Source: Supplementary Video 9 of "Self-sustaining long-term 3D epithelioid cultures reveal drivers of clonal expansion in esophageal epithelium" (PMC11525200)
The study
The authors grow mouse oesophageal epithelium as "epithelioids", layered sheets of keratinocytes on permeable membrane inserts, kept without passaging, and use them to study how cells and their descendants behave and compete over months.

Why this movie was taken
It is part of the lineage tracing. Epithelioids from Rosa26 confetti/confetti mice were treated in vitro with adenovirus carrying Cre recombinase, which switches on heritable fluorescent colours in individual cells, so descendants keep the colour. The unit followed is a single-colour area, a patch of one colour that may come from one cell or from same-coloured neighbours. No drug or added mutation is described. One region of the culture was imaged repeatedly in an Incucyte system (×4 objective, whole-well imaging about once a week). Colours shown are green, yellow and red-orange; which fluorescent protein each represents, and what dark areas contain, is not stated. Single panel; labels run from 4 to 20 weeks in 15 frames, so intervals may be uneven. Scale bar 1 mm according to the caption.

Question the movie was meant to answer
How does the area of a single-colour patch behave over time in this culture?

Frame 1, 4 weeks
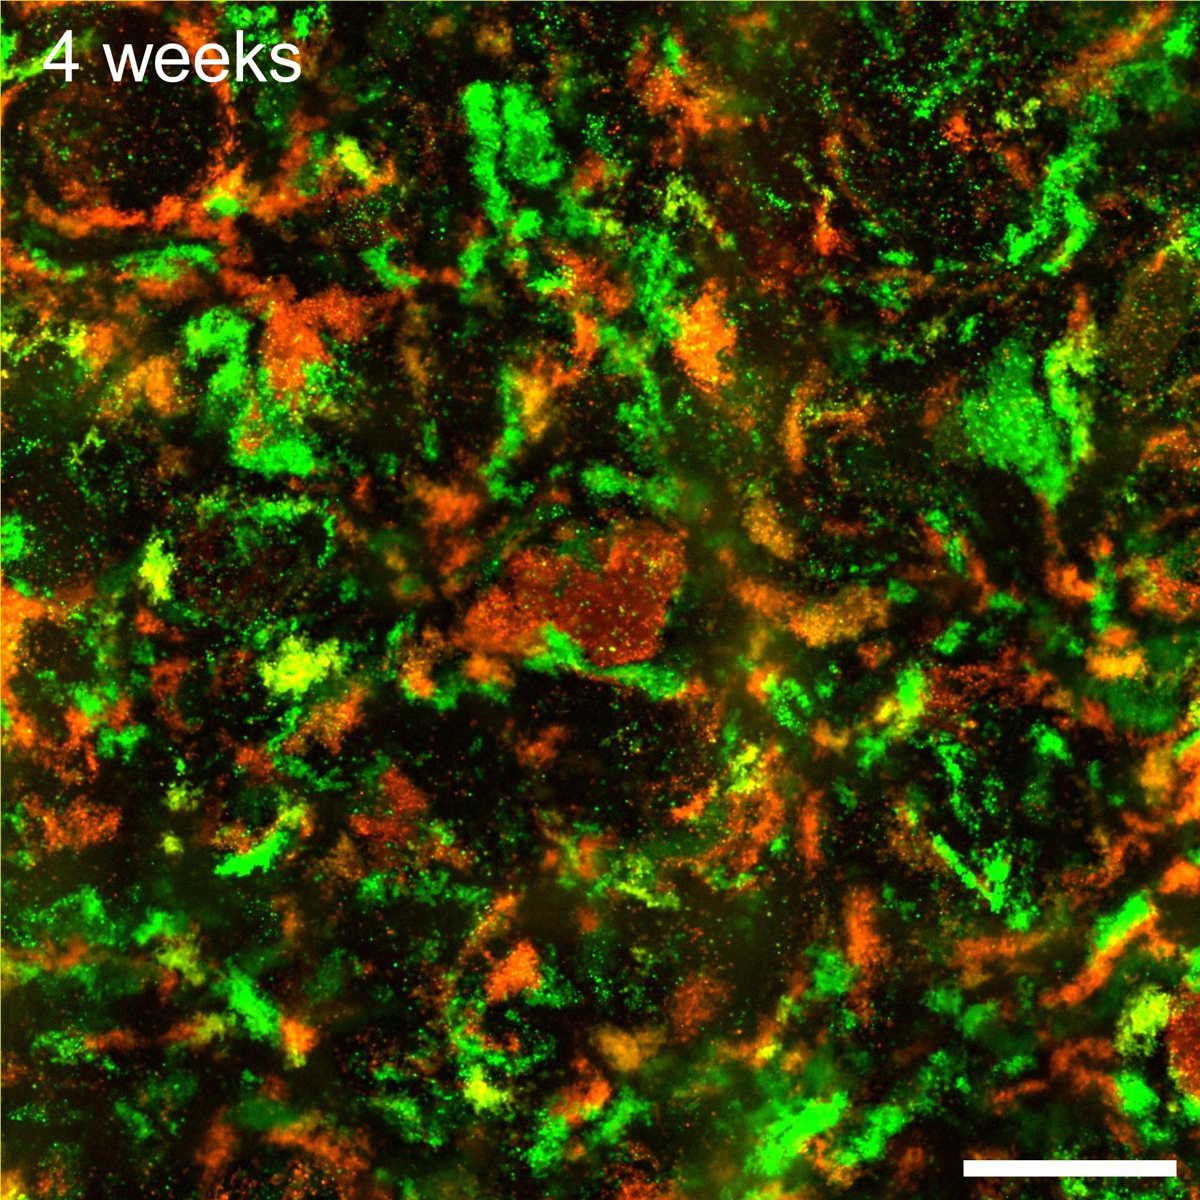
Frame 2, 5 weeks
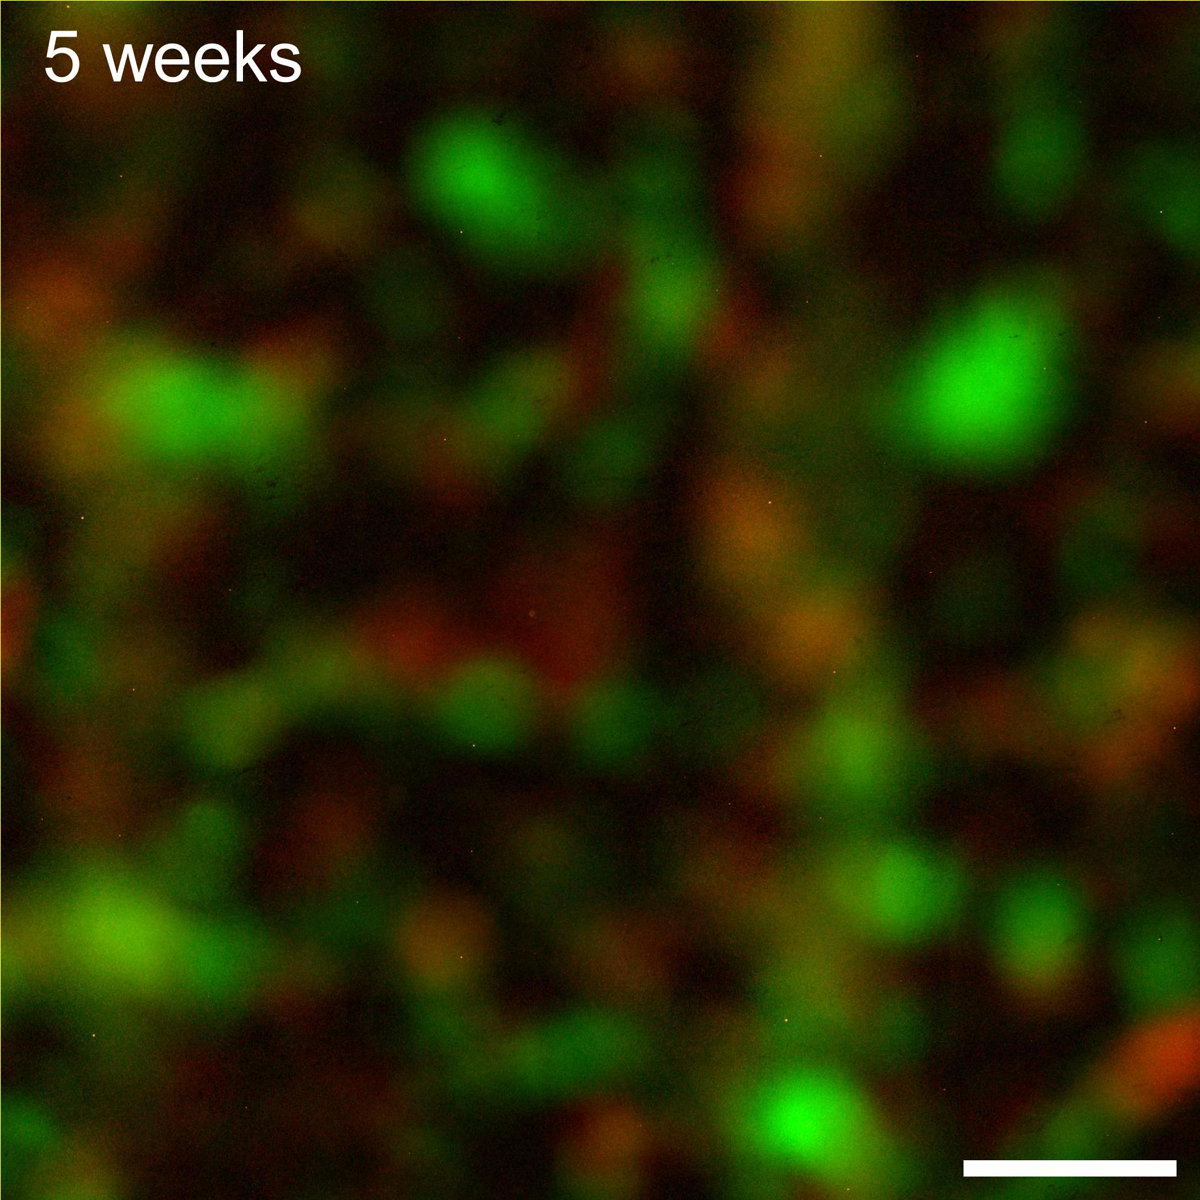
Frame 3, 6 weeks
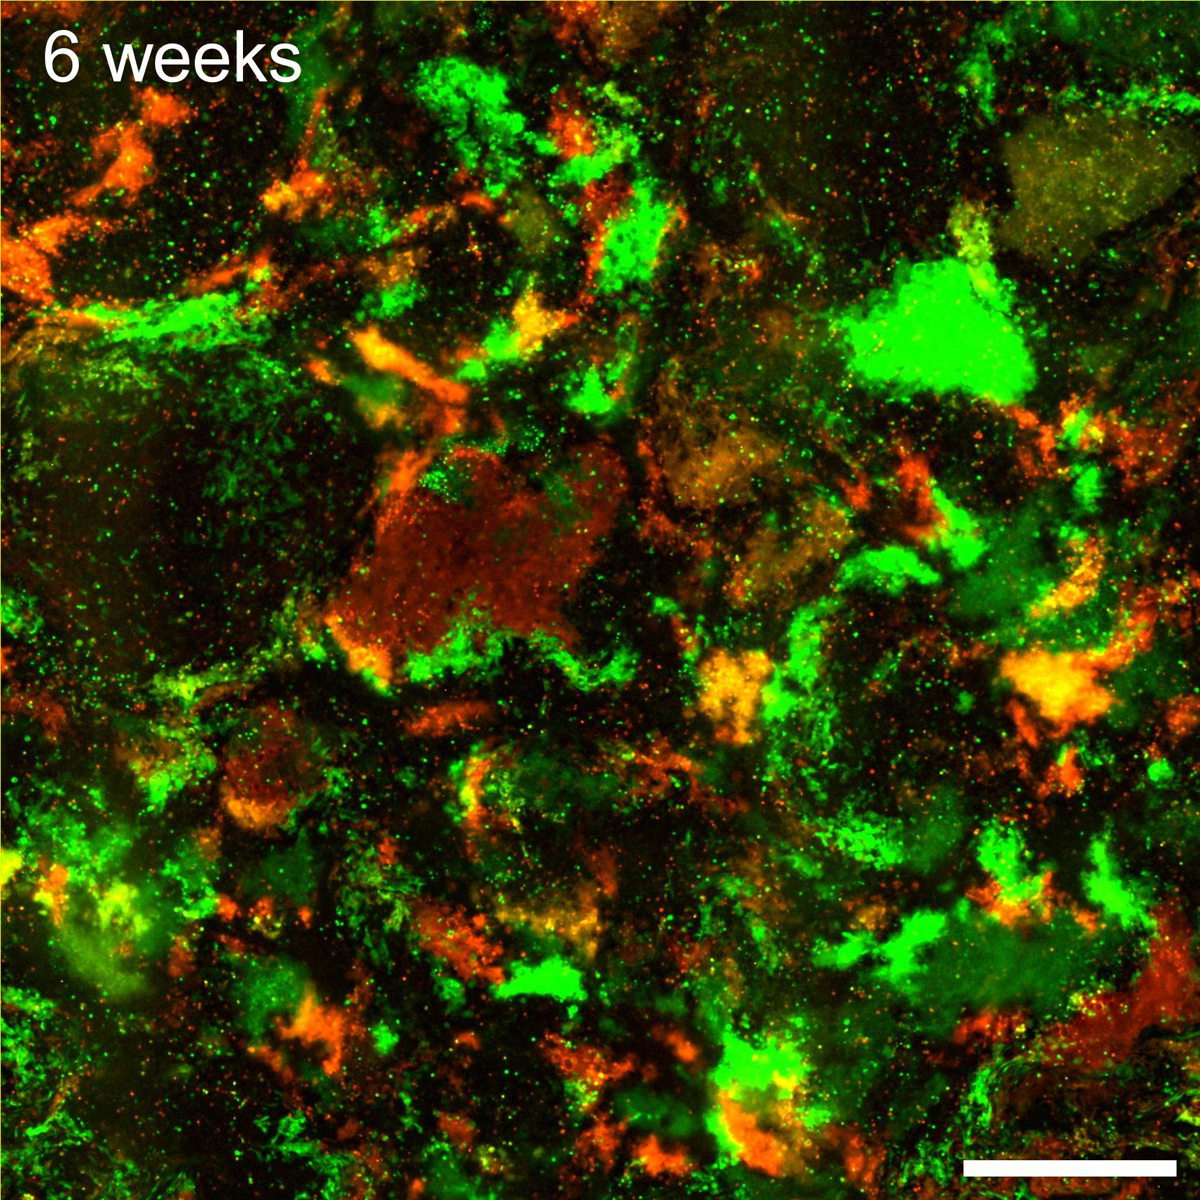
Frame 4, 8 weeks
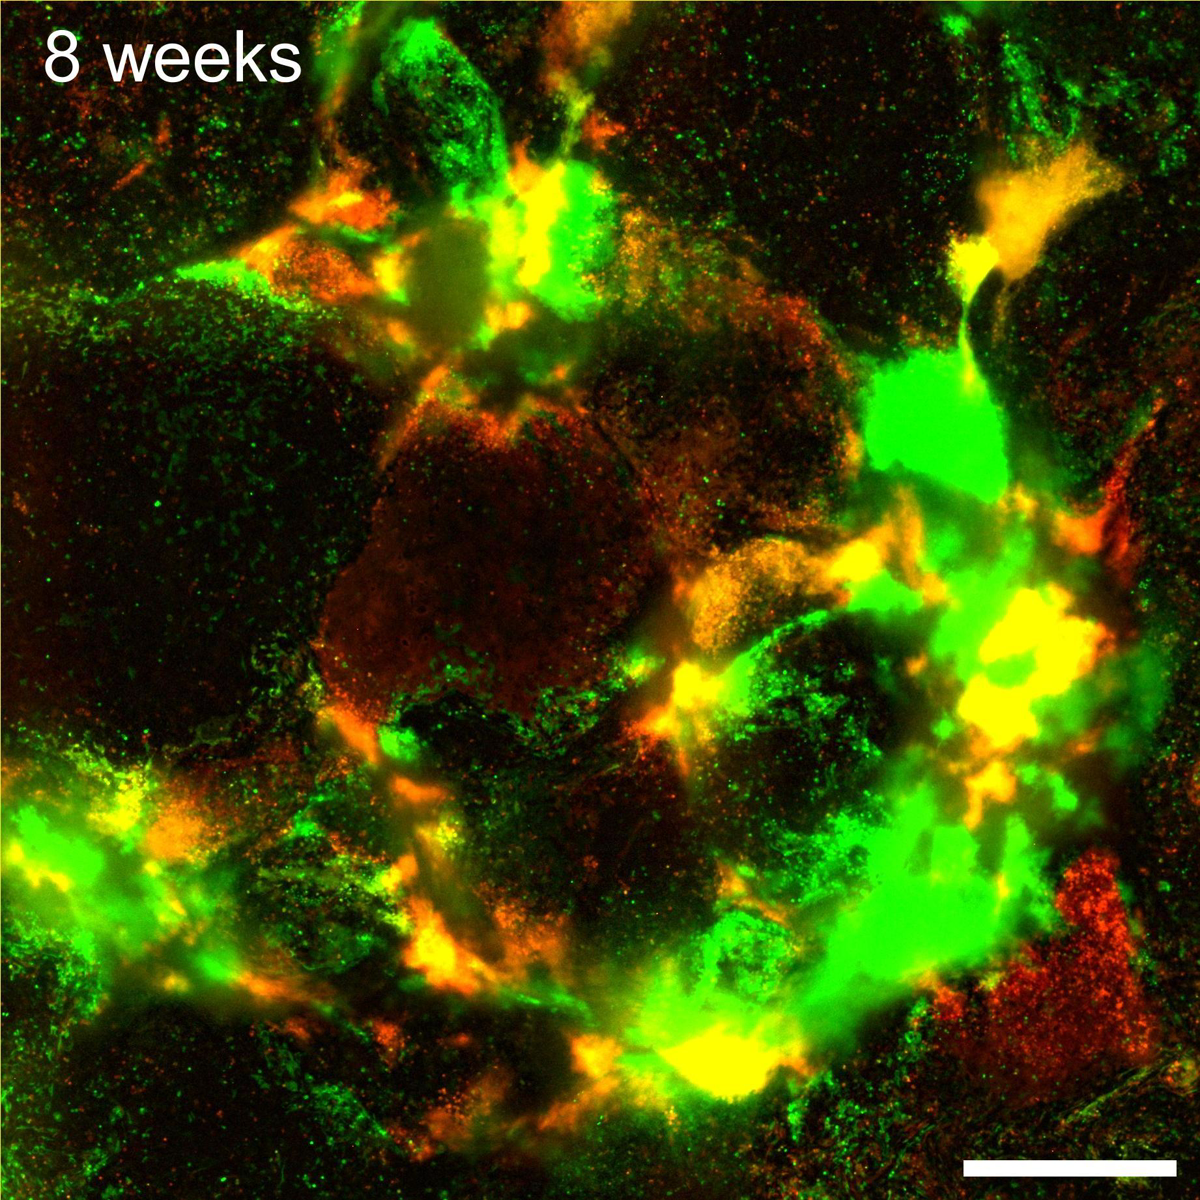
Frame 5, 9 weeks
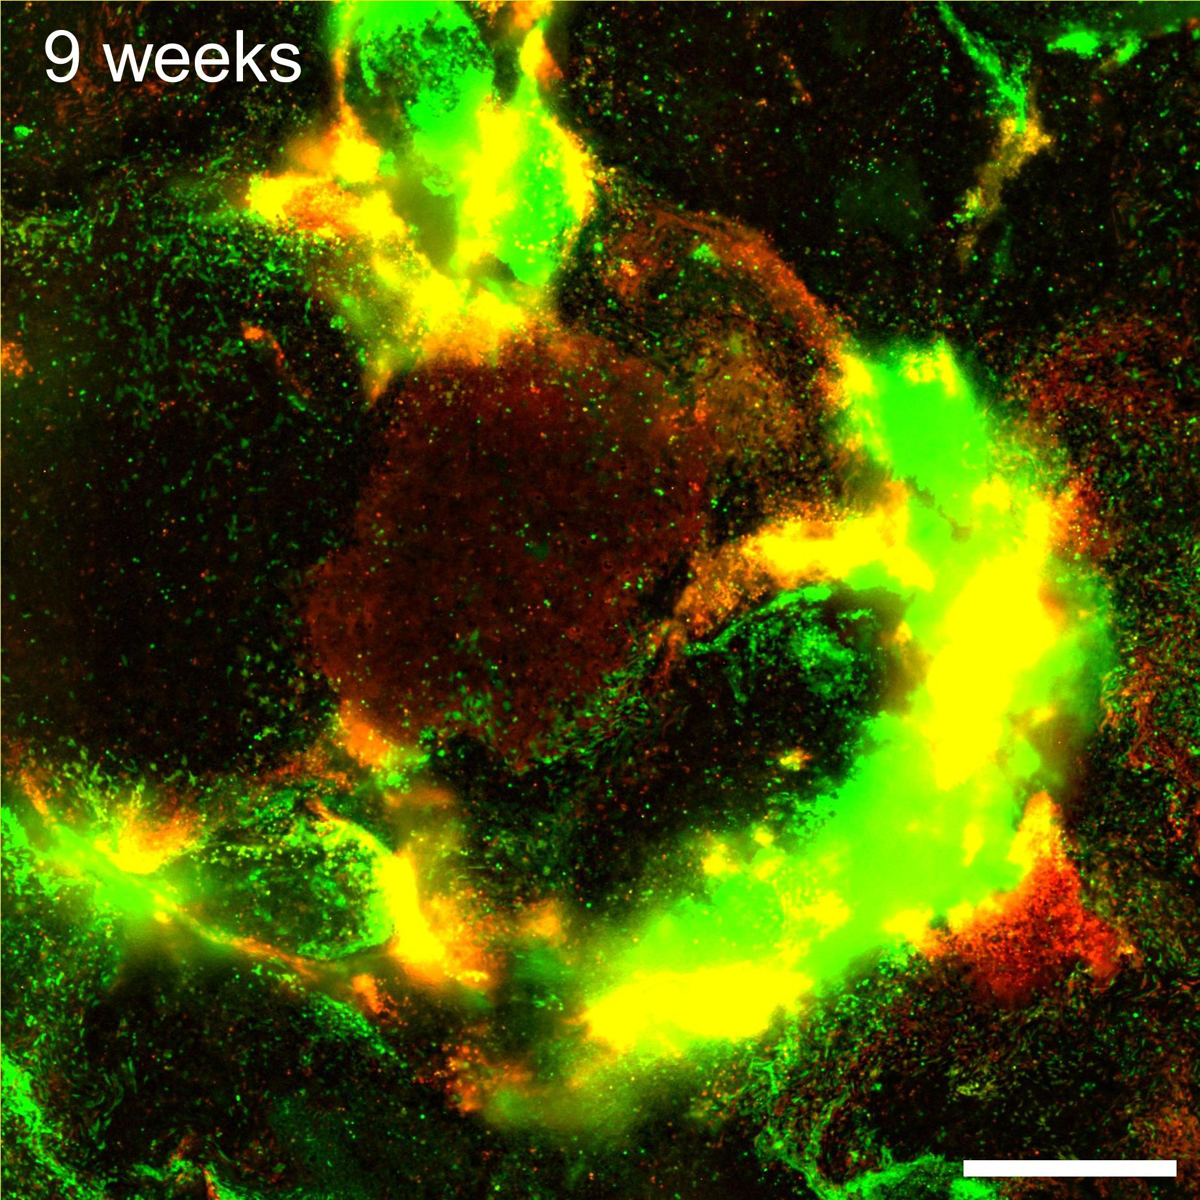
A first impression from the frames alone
Most of the mosaic is reorganised in one two-week step, by mass movement rather than gradual clone loss. Seen: at week 6 many small patches still fill the field. At week 8 broad areas are nearly free of patches, and most bright label lies in thick, blurred, mixed-label cords between rounded territories. Established: neutral replacement loses families gradually and locally as neighbours fill vacancies. Inference: millimetre-scale transport of labelled cells, by contraction, pushing or retraction of a layer, removed much of the mosaic here. If so, patch counts or areas compared across this step would misread mechanics as clonal dynamics. The single abrupt episode, with later change mostly slower, could reflect a mechanical instability of the layered sheet or a handling event.

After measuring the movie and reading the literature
Coloured patches gather into cords in one culture
In one long-lived sheet of mouse gullet cells, many small coloured patches give way between weeks 6 and 8 to widening colour-poor areas separated by thick bright cords, which have largely gone by week 11; whether the cells were pushed there, pulled there or replaced in place is untested.

The tests that would prove mass movement are missing. There are no usable images inside weeks 6-8, no depth data, and no independent culture with cords. A compression test on individual patches succeeded in only 1 of 3, and at weeks 8-9, not 6-8. Cause and mechanism are therefore untested.

What is seen is clear but local. Persistent landmarks show that the area is the same. In the Video 9 field patch density falls from 2.20 to 0.56 per mm2 between weeks 6 and 8, while the area bright in both colours rises from 0.013 to 0.063 and total brightness rises. Blur and saturation add to the merging. Cords lie between rounded territories, and largely vanish between weeks 10 and 11, when saturated pixels fall from 10.3% to 1.7%.

The first reader was partly right about timing. Weeks 6-8 show the steepest proportional fall in patch density in 4 of 4 regions measured, though all belong to one culture and one region reverses at a lower threshold. But clearing had begun earlier: in 3 of 3 fixed circles the bright fraction already fell from week 4 to 6, and one circle cleared only by week 9. The left territory is visible at week 6, and its empty core continues to widen afterwards.

Overlap matching shows that Videos 7, 8 and 9 are one culture. Cords occur in part of it; its left side and the Video 8 field coarsen without them. Video 6 has none, with 4-weekly sampling. So cords occur in 1 of 2 distinguishable cultures. Brightness rises from week 6 to 8 in only 1 of 4 regions and falls in three, so label retention is not general; the composite labelled fraction is flat.

The best reading, at about 45%, is that widening patches compact their neighbours into cords that are later lost. Retraction of an upper layer (25%) and local replacement with blur (20%) remain open. The green patch, which moved without shrinking, and the olive patch, whose signal was not conserved, do not support simple compression.

The source paper prints this field, including the week-10 cord, without comment. It fits pooled data from 351 areas in 9 cultures to neutral drift and ignores the first two time points. One culture cannot challenge that fit. The source is the only paper opened; corralling and compression in mosaic stem-cell cultures (PMC8443275) is known to me here from its abstract. What is left as new is a local, transient cord phase in one culture.

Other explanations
1. Contraction or retraction of a loosened upper layer into cords (about 25%). For: blur, mixed colours, rapid disappearance at weeks 10-11, green patch shifted without shrinking. Against: clearing starts before week 6 and coloured patches enlarge with coherent borders. Not separable without depth images.
2. Local clone replacement, with blur and saturation merging what remains (about 20%). For: density also falls most steeply at weeks 6-8 in regions without cords, and R+G falls in 3 of 4 regions. Against: label rises in the cord region and the green patch shifts 0.47 mm.
3. Local disturbance or handling (about 8%). For: steepest fall in weeks 6-8 in 4 of 4 regions of this culture fits a shared event. Against: clearing before week 6; the switch to mFAD came one week after induction. Handling dates are not given.
4. Misregistration or different area (<1%): persistent landmarks.
5. Display rescaling as main cause (about 1%): dark percentiles similar in frames 3 and 4 (R p25 16, 17; G 20, 14), although G p25 does fall.

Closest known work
Nearest paper opened: PMC11525200 (the source; passages and figures). Same culture and field; it prints the week-10 cord and fits pooled SCA data to neutral drift. Left as new: only the description of a local, transient gathering of label into cords in one culture, starting before week 6 and ending about week 11.

Not opened (titles and abstract openings only, so leads and not tests; no calls remain):
PMC8443275: variant human pluripotent cells eliminate wild-type cells by corralling and mechanical compression. Similar proposed mechanism; different cells, genetic variants, no stratified sheet.
PMC9257086: model of winners squeezing out infected losers.
PMC10008632: smooth-muscle sheets retract from holes into 3D clusters; resembles the retraction rival.
PMC9794873: merging and fragmentation make clonal data ambiguous.
PMC8510697: crowding responses and p53/Notch clone dynamics in squamous epithelia, by simulation.
PMC6904747: collective motion in keratinocyte stem-cell cultures.
Eight searches of open papers found no description of transient label-rich cords in oesophageal culture; this is a limited search.

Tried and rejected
Videos 7 and 8 as independent replicates: same culture.
Cross-overlap NCC as registration over time: it only compares crops of one image.
Patch compression test: 1 of 3 consistent (lower-right red, weeks 8-9 only); green moved without shrinking; olive not conserved. The red patch is partly cut by my week-6 box, so its week 6-8 change is not used.
Central red segmentation: unstable (0.86, 0.20, 1.25, 1.01, 4.58 mm2).
Patch count as loss: merging by blur lowers it.
Frame correlation as proof that weeks 4-6 changed more: depends on patch size, and the density measure says the opposite.
Empty circles: not specific. At week 4 the largest (0.89 mm) lies in dim mosaic, and others fall on dim mosaic or the red patch; the upper circle shrinks at week 11.
Fixed circle at 8.0, 4.3 mm: lies on the dim red patch, excluded from the count.
My first wording that label was retained generally and that the left side coarsened gradually: withdrawn; see observation details.
The last printed Video 8/6 matches after week 8 were truncated and are not used.
No optical flow was attempted across the two-week gap.

